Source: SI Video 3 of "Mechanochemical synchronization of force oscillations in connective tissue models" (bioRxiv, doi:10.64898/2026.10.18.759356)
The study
The authors embed multicellular spheroids of fibroblasts in 3D collagen gels and measure how the cells mechanically act on the surrounding matrix over about a day.

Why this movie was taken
It is part of the basic description of untreated spheroids. One spheroid (the dark body near the centre), made from primary human cancer-associated fibroblasts of a luminal B breast tumour, sits in 1.2 mg/ml collagen type I containing 4 µm beads. Brightfield, equatorial plane, 4x objective, single panel. Nothing is fluorescent: the coloured arrows are a computed overlay from particle image velocimetry of the beads, showing cumulative (accumulated) matrix deformation; colour gives its size, from dark blue (0) to dark red (>300 µm). The red outline and red dot are also overlays; the caption does not explain them. The printed clock (h:min) runs from 0:00 to 23:40; the frame interval is probably about 4 min (inferred from the frame count). Scale bar 200 µm.

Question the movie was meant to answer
Does the collagen around the spheroid deform over 24 h, and if so where, in which direction, by how much and with what time course?

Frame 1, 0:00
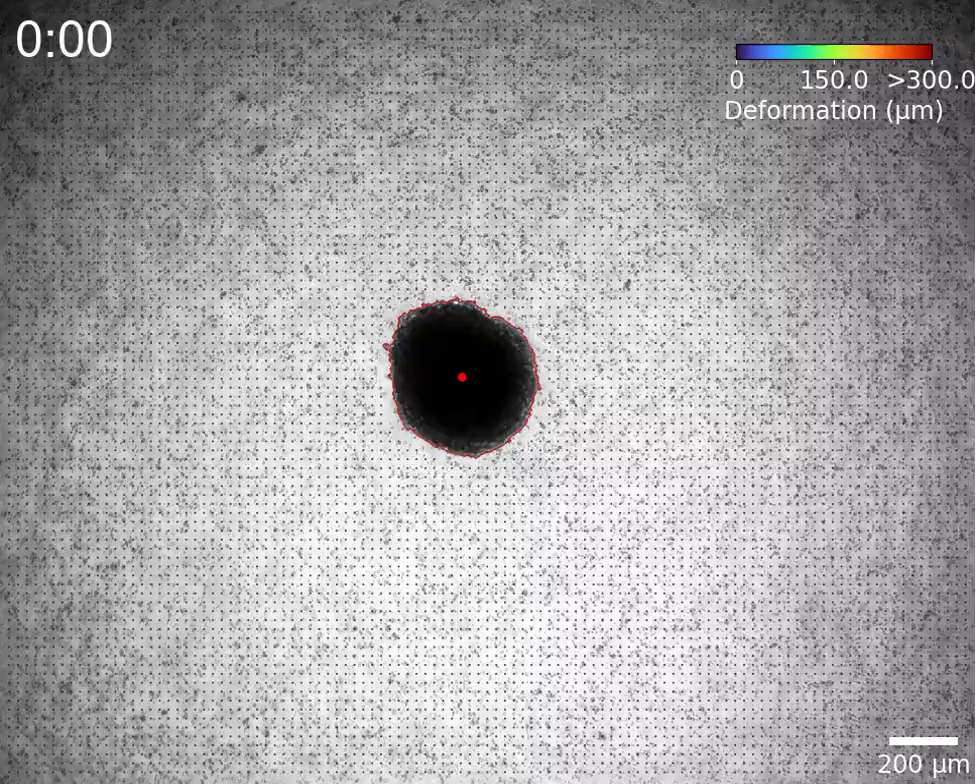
The spheroid is a packed ball of cancer-associated fibroblasts, roughly 450 µm across, embedded in a soft, fibrous collagen I network. In other work, fibroblasts like these grip collagen through integrin adhesions and pull on it with actomyosin, and many cells pulling together can draw fibres inward, align them and stiffen the gel. Because stretched collagen fibres carry load while compressed ones buckle, such pulls can reach many cell lengths. Fibroblasts can also push on the matrix, digest it with proteases, or crawl out into it. The beads are passive tracers lodged in the network, so their motion will show whether the gel is drawn inward, pushed outward or left alone, and how far any effect travels.

At 0:00 the spheroid is compact and nearly round, too dense to transmit light, with a slightly rough edge, one small bump on its flank, and no invading strands resolved at this magnification. The beads are scattered through the surrounding gel with no obvious radial pattern, so no strong collagen remodelling is evident yet. Every displacement marker is a dot because this is the reference for the accumulated deformation: zero is set by definition, and the cells may already hold tension from before imaging began.

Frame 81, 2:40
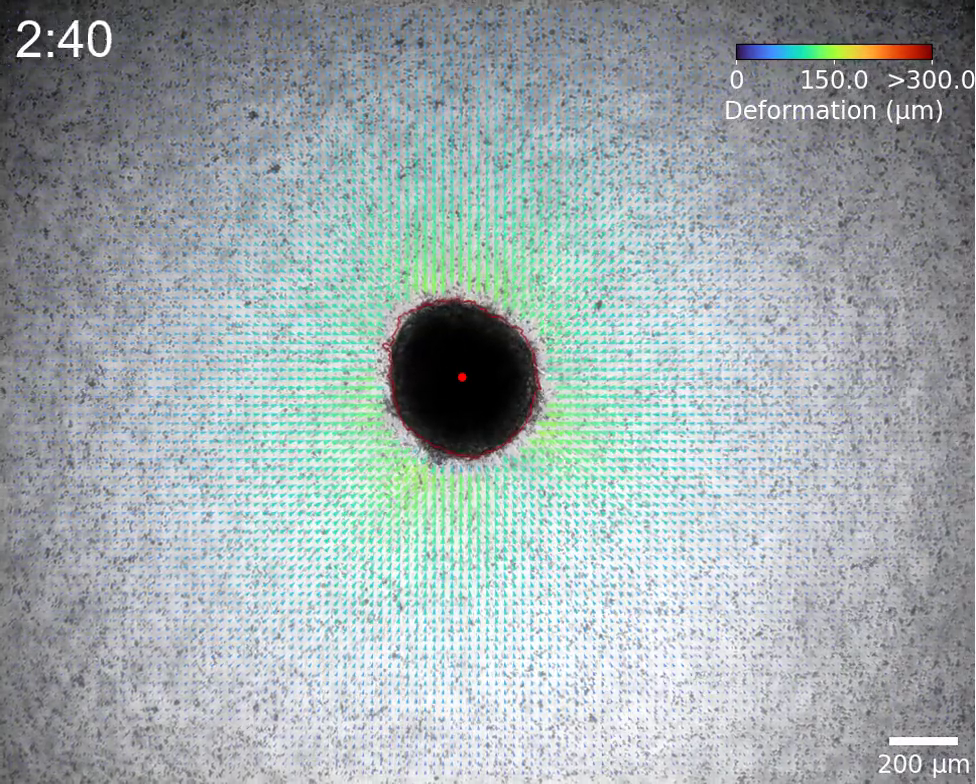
The fibroblasts are hauling the collagen inward from all sides, and they began almost at once. Beads on every side approach the spheroid, which rules out drift of the whole gel. Beside the spheroid the beads themselves have moved roughly 15 µm by 0:24, 30 µm by 0:40 and 40 µm by 0:56, while the arrows are still too small to show it. Displacement then climbs to about 115 µm around the spheroid, and roughly 140 µm at its peak, by 2:40. So adhesions and actomyosin were probably engaged already when imaging started.

From about 1:00 the haul is not perfectly steady: roughly every half hour it stalls, or slips back by about a micrometre, for a few minutes. The cells may be easing their pull together.

The spheroid does not shrink, so shrinkage cannot account for this displacement. Cells at the rim are probably reeling in fibres and packing them against the surface, consistent with beads crowding there, most clearly at one lower patch. Matrix flow out of the imaged plane could contribute.

A bead cluster about 900 µm from the centre still moved roughly 70 µm, so displacement fades gradually, as expected if tensed fibres transmit load. No invading strands are resolved.

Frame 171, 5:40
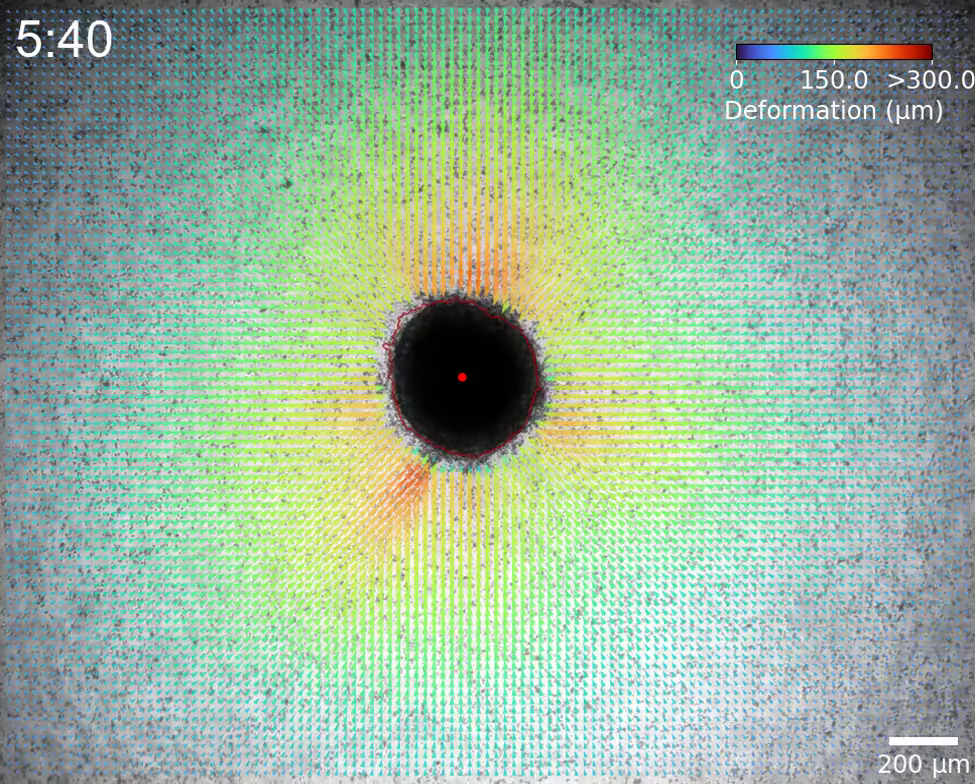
The fibroblasts keep drawing collagen inward, but the matrix near the spheroid now comes in more slowly, and in strokes. Peak displacement rises from roughly 140 to 240 µm in three hours, about 30 µm per hour against an average of about 50 before. Resistance from stretched, stiffening fibres probably grows as the cells reel them in, although a change in contractile output would look the same.

The strokes are now plain: five times, 24-36 min apart, the gel on all sides slips outward together by about 1-2 µm within some 4 min, then is pulled in again past its former position. Such timing on every side points to cells across the spheroid relaxing and recontracting together; spheroids of luminal B breast cancer cells are known to twitch in this way after about 2 h (PMC7192581). What couples the cells is not shown.

Distant gel has not slowed as much. Collagen 700-1000 µm from the centre gains another 50 µm or so, so the load is reaching a long way through the network.

The pull has become more uneven, strongest in one lower sector and above the spheroid, with weaker patches on both flanks. Local differences in cell grip or fibre alignment could reinforce such sectors. The spheroid hardly changes size while a ragged, bead-rich rim thickens around it; protruding cells could be hidden within it.

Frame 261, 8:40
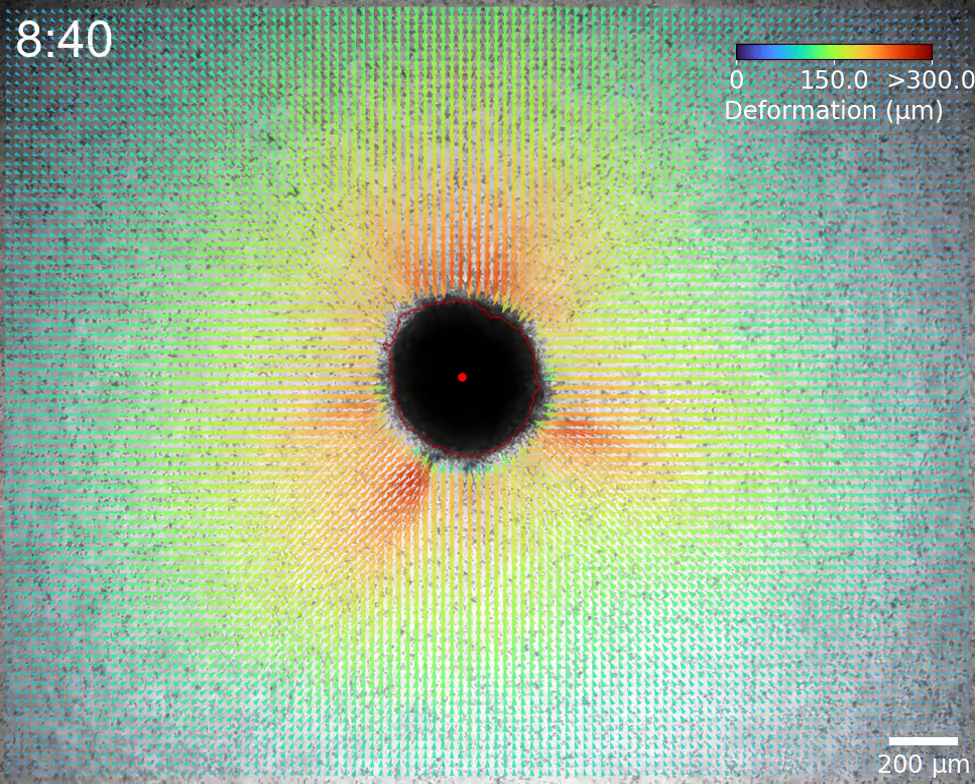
The fibroblasts are still drawing collagen inward, but the net pull is now slowing throughout the gel. Peak displacement beside the spheroid creeps from about 240 to 265 µm in three hours, and collagen around 700-800 µm from the centre advances only some 20 µm, against about 50 µm in the previous interval. Slowing at this range argues against local crowding at the spheroid surface as the sole brake. A stretched, stiffening network probably resists more, though weaker contraction would also fit.

Part of the slowing has a visible cause: the relaxations have grown. Seven times, about 25 min apart, the surrounding gel springs back outward on all sides by roughly 2-4 µm in about 5 min and is then hauled in again. The network is therefore under live tension and recoils elastically when the cells let go, but only by a small fraction of what has accumulated, so the rest is either still held by the cells or locked in by rearranged fibres.

One of the weaker flank patches has strengthened into a third major sector, alongside those above and below the spheroid. Its gradual growth in place suggests that a local group of cells is tightening its grip along aligned fibres, although neither is resolved here. The spheroid barely changes size, its bead-rich rim persists, and no invading strands are resolved.

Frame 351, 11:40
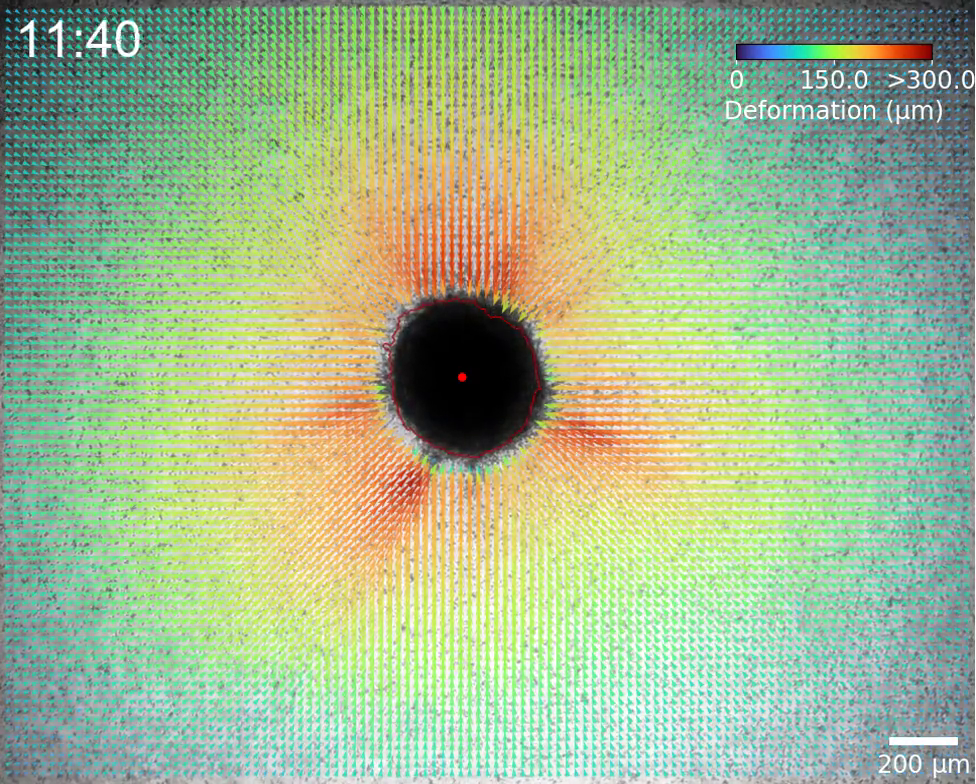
The fibroblasts now work in a steady rhythm of pull and release, and the collagen gains only a little with each cycle. Eight times in these three hours, every 20-28 min, the gel on all sides slips outward by roughly 2-4 µm within about 5 min and is then drawn in again over the following 15-20 min. The recoil gives back about half of what each pull gains. Peak displacement therefore rises only from about 265 to 285 µm, and gel 600-1000 µm away advances about 15 µm.

The outward movement is synchronous around the spheroid and reaches more than 1 mm, so it is probably a shared drop in contraction transmitted through a taut network rather than local loss of grip by a few cells. The net creep could come from cells taking a fresh, slightly longer haul each cycle, or from collagen fibres slipping and rearranging under repeated load.

The main sectors deepen and widen in place, and a smaller one strengthens on the opposite flank. Such stability suggests lasting force paths, probably aligned fibres. Accumulated displacement stays lower right at the surface, perhaps because packed collagen stopped moving early, though beads are hard to track there. The spheroid and its rim barely change, with no invading strands resolved.

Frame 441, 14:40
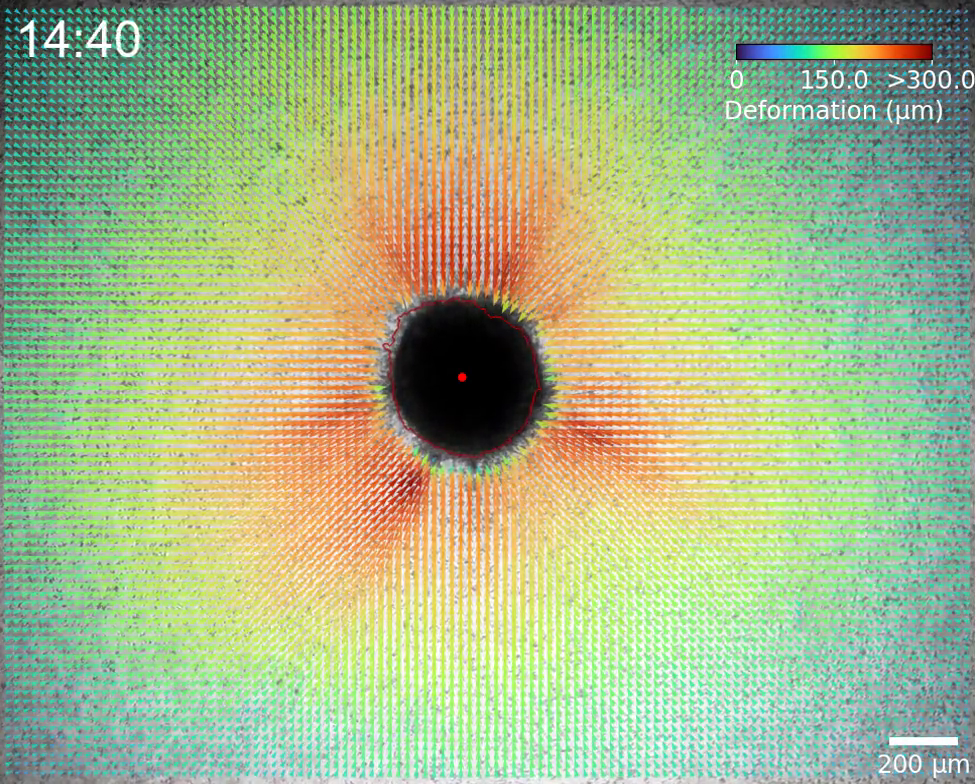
The fibroblasts have still not reached a standstill with the network: they keep pulling and releasing, and the collagen ratchets slowly inward on all sides. Six times, 20-40 min apart, the gel slips outward by a few micrometres for about 6 min before the next haul. The beat is somewhat less regular than in the previous interval. Peak displacement beside the spheroid edges from about 285 to 295 µm, near the top of the scale, where further gains are hard to read. Gel out to beyond 1 mm gains about 10-13 µm.

Because the net gain is nearly the same close by and far out, much of the gel now seems to be sliding in together rather than stretching mainly near the cells. That favours slow fibre rearrangement or continued reeling, cycle by cycle, over a lasting rise in contraction, though displacement alone cannot measure force.

The lower sector and the neighbouring flank sector broaden toward each other, so collagen between them is joining the pull, probably through fibre cross-connections. The spheroid and its bead-rich rim barely change, and no invading strands can be made out beneath the arrows.

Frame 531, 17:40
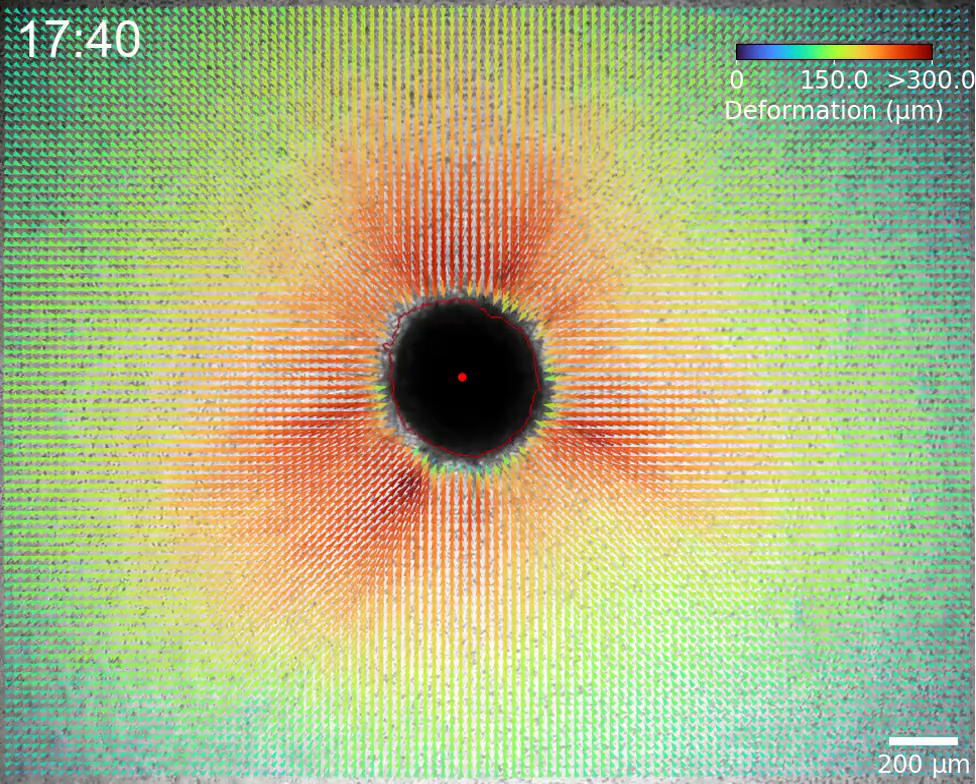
The fibroblasts are still drawing collagen inward in pulses, and the net creep shows no clear sign of dying out. Gel from beside the spheroid to more than 1 mm away gains about 10-15 µm, as much as in the previous three hours. Six short relaxations, 20-32 min apart, again let it slip outward by roughly 2-4 µm at a time on all sides. A passive network under constant load usually creeps ever more slowly; here the load is repeatedly dropped and renewed, so the persistence hints that cells take up new fibre with each contraction, or that fibre bonds keep giving way. Peak displacement is now at about the 300 µm limit of the scale, so further gains there cannot be judged.

The strong sectors lengthen outward in place, and the lower and flank sectors now form an almost continuous zone of large displacement. Load is probably spreading sideways through fibre junctions. Gel far below the spheroid lags, so the pull remains uneven.

The spheroid and bead-rich rim barely change in size. No invading strands are resolved, but the arrows cover the gel where they would appear.

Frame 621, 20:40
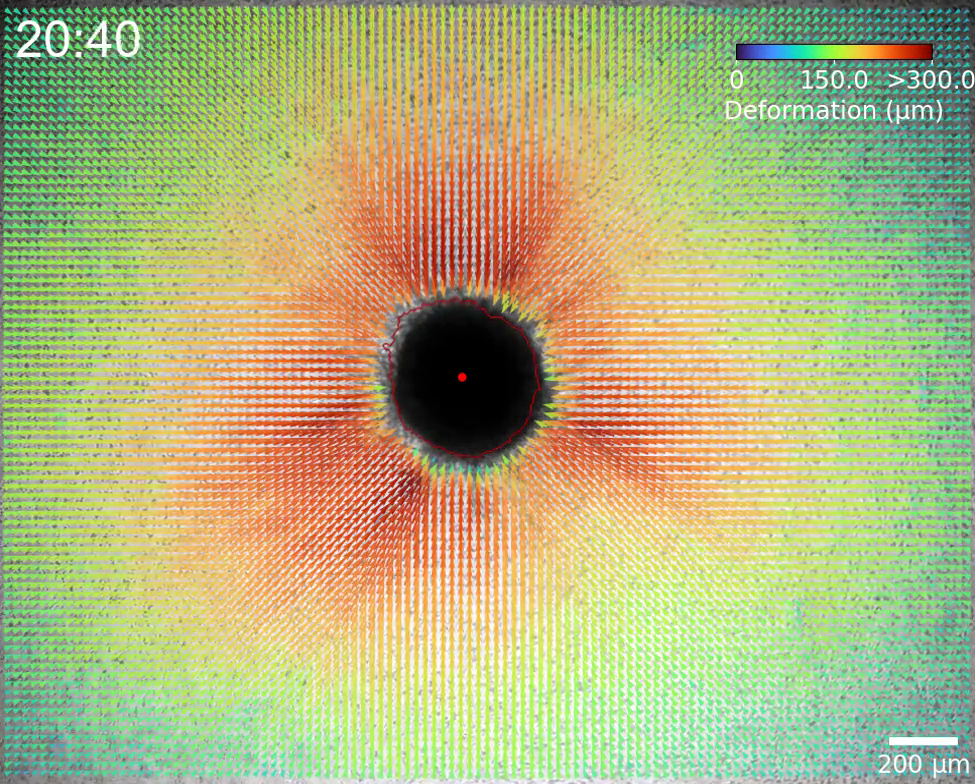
The fibroblasts keep up their pull-and-release rhythm, but each cycle now gains less: gel at most distances advances only about 10 µm in three hours, and gel closest to the spheroid about 5 µm. The rhythm itself has not slowed. Eight relaxations, 20-32 min apart, each let the surrounding gel slip outward by roughly 2-4 µm on all sides, so cells across the spheroid still act together and the network is still under live tension.

The gain is fairly even around the spheroid, above it as well as on the flanks and below, and strong sectors widen sideways. Load is probably still recruiting neighbouring fibres where the network had been less taken up.

The red outline keeps the shape seen at 0:00, so it probably marks the starting boundary. The opaque cell mass fills most of it but has drawn back by a few tens of micrometres on the upper left flank and reaches beyond it on the lower right. Cells may be shifting, or thinning out where the edge turns paler. The collagen that has flowed in ends up outside this mass, partly in a rim only some 30-50 µm thick. Such compaction is plausible because this gel is over 99% liquid, which can drain as fibres crowd together. No invading strands are resolved beneath the arrows.

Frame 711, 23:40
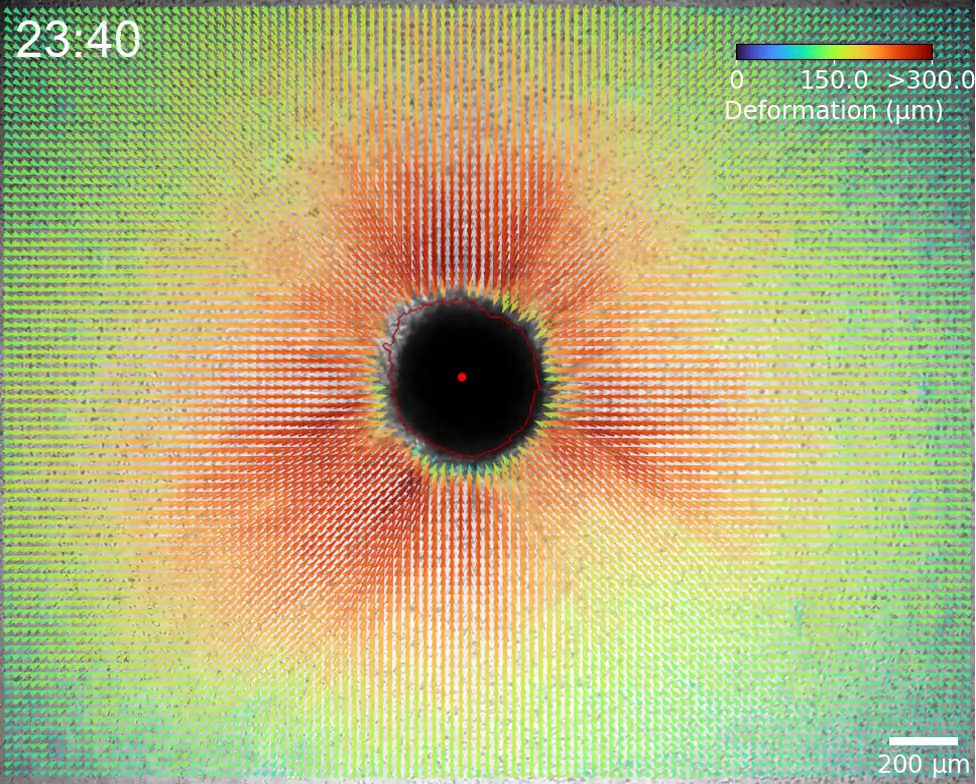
The fibroblasts end the day still pulsing, but the net inward creep has nearly run out: gel from 400 µm to beyond 1 mm gains only about 4-5 µm in three hours, half the previous gain, and gel nearest the spheroid gains nothing measurable. Relaxations continue every 16-36 min on all sides, though both the slips and the hauls between them are weaker. Each pull now little more than restores what the last relaxation gave back. Tired or less contractile cells, or a gel already taken up, would both fit.

The main sectors keep their places. The largest displacements, near 300 µm, lie about 110-330 µm from the surface, farther out than earlier. They probably total the collagen flow past each fixed place, as in an earlier version of this method (PMC7192581), so they need not be one patch's path.

The opaque mass has drawn back further on the upper left flank and extends on the lower right, so its centre has shifted by some 25 µm. No invading strand is resolved, but the arrows hide the gel beside the spheroid, so invasion cannot be excluded. Overall, an immediate fast haul gives way to long, pulsed creep, with most of the readable peak reached by 5:40. The recoils show that some tension is live; fully relaxing the cells would show how much of the rest is lasting fibre rearrangement.

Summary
Cancer-associated fibroblasts in the spheroid act together as a pulsing inward pump on the collagen. In other work such cells grip fibres through integrins and pull them with actomyosin; here only the resulting bead motion is visible. The haul starts within minutes, before the arrows show it, and comes from all sides: peak accumulated displacement reaches about 140 µm by 2:40 and 240 µm by 5:40. It then slows, reaching about 285 µm at 11:40 and the 300 µm scale limit by 17:40, and gains only about 4-5 µm over most of the gel in the last three hours. Inward motion is not smooth. Faint stalls from about 1:00 grow into clear relaxations, on average every 25-30 min, in which the whole gel slips outward by roughly 2-4 µm within about 5 min and is then pulled in again. From about 8:40 the recoils give back around half of each pull. Slowing probably reflects a stretched, stiffening network, weaker contraction, and these losses. Strong sectors grow in place and broaden, probably along aligned fibres. The spheroid does not shrink, and a bead-rich rim builds around it; no invading strands are resolved beneath the arrows.

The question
Yes, the collagen deforms, nearly radially inward and on every side. By 23:40 displacement is largest about 110-330 µm from the spheroid surface, in sectors above, below and on the flanks, and fades gradually to roughly 110-175 µm along the field edge. The time course is an immediate fast rise, then a long creep made of pull-and-release cycles: compare 0:00, 5:40, 11:40, 17:40 and 23:40 for the trend, and successive frames for the pulses. The movie answers direction, location and timing clearly for this one spheroid, but magnitude only partly. The scale tops out near 300 µm, early arrows are too small to see, values at the crowded surface are unreliable, one plane is imaged, the field cuts off the far gel, and displacement is not force.

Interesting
1. About 50 brief relaxations occur over the day, on all sides and out to more than 1 mm. Luminal B breast cancer spheroids were reported to twitch in synchrony, relaxing in about 5 min and recontracting in about 15 (PMC7192581). High confidence in the pulses; their trigger and the coupling between cells are unknown here. Image calcium and myosin activity together with the beads, and block gap junctions or integrins.

2. Displacement falls only from about 210 to 125 µm between about 0.7 and 1.5 mm, far more gently than in a simple elastic 3D gel. More collagen may therefore flow in from afar than reaches the rim, so the gel may densify over hundreds of micrometres. Moderate confidence, as gel boundaries and out-of-plane flow matter. Test with 3D bead tracking and gels of different thickness.

3. The sectors visible at 5:40 persist to 23:40. An early local advantage may align fibres and reinforce itself. Persistence is clear; its cause is a guess. Image fibres, and cut a sector with a laser.

4. The rim darkens and thickens, notably on the flank right of the spheroid and below it, while the opaque mass shifts that way by some 25 µm. This could be packed collagen and beads, or cell spreading. A companion movie of another CAF spheroid in the same gel, without arrows, shows radial strands by 17:40, so invasion may be hidden here. Low confidence in which. Label nuclei and actin, and remove the overlay.

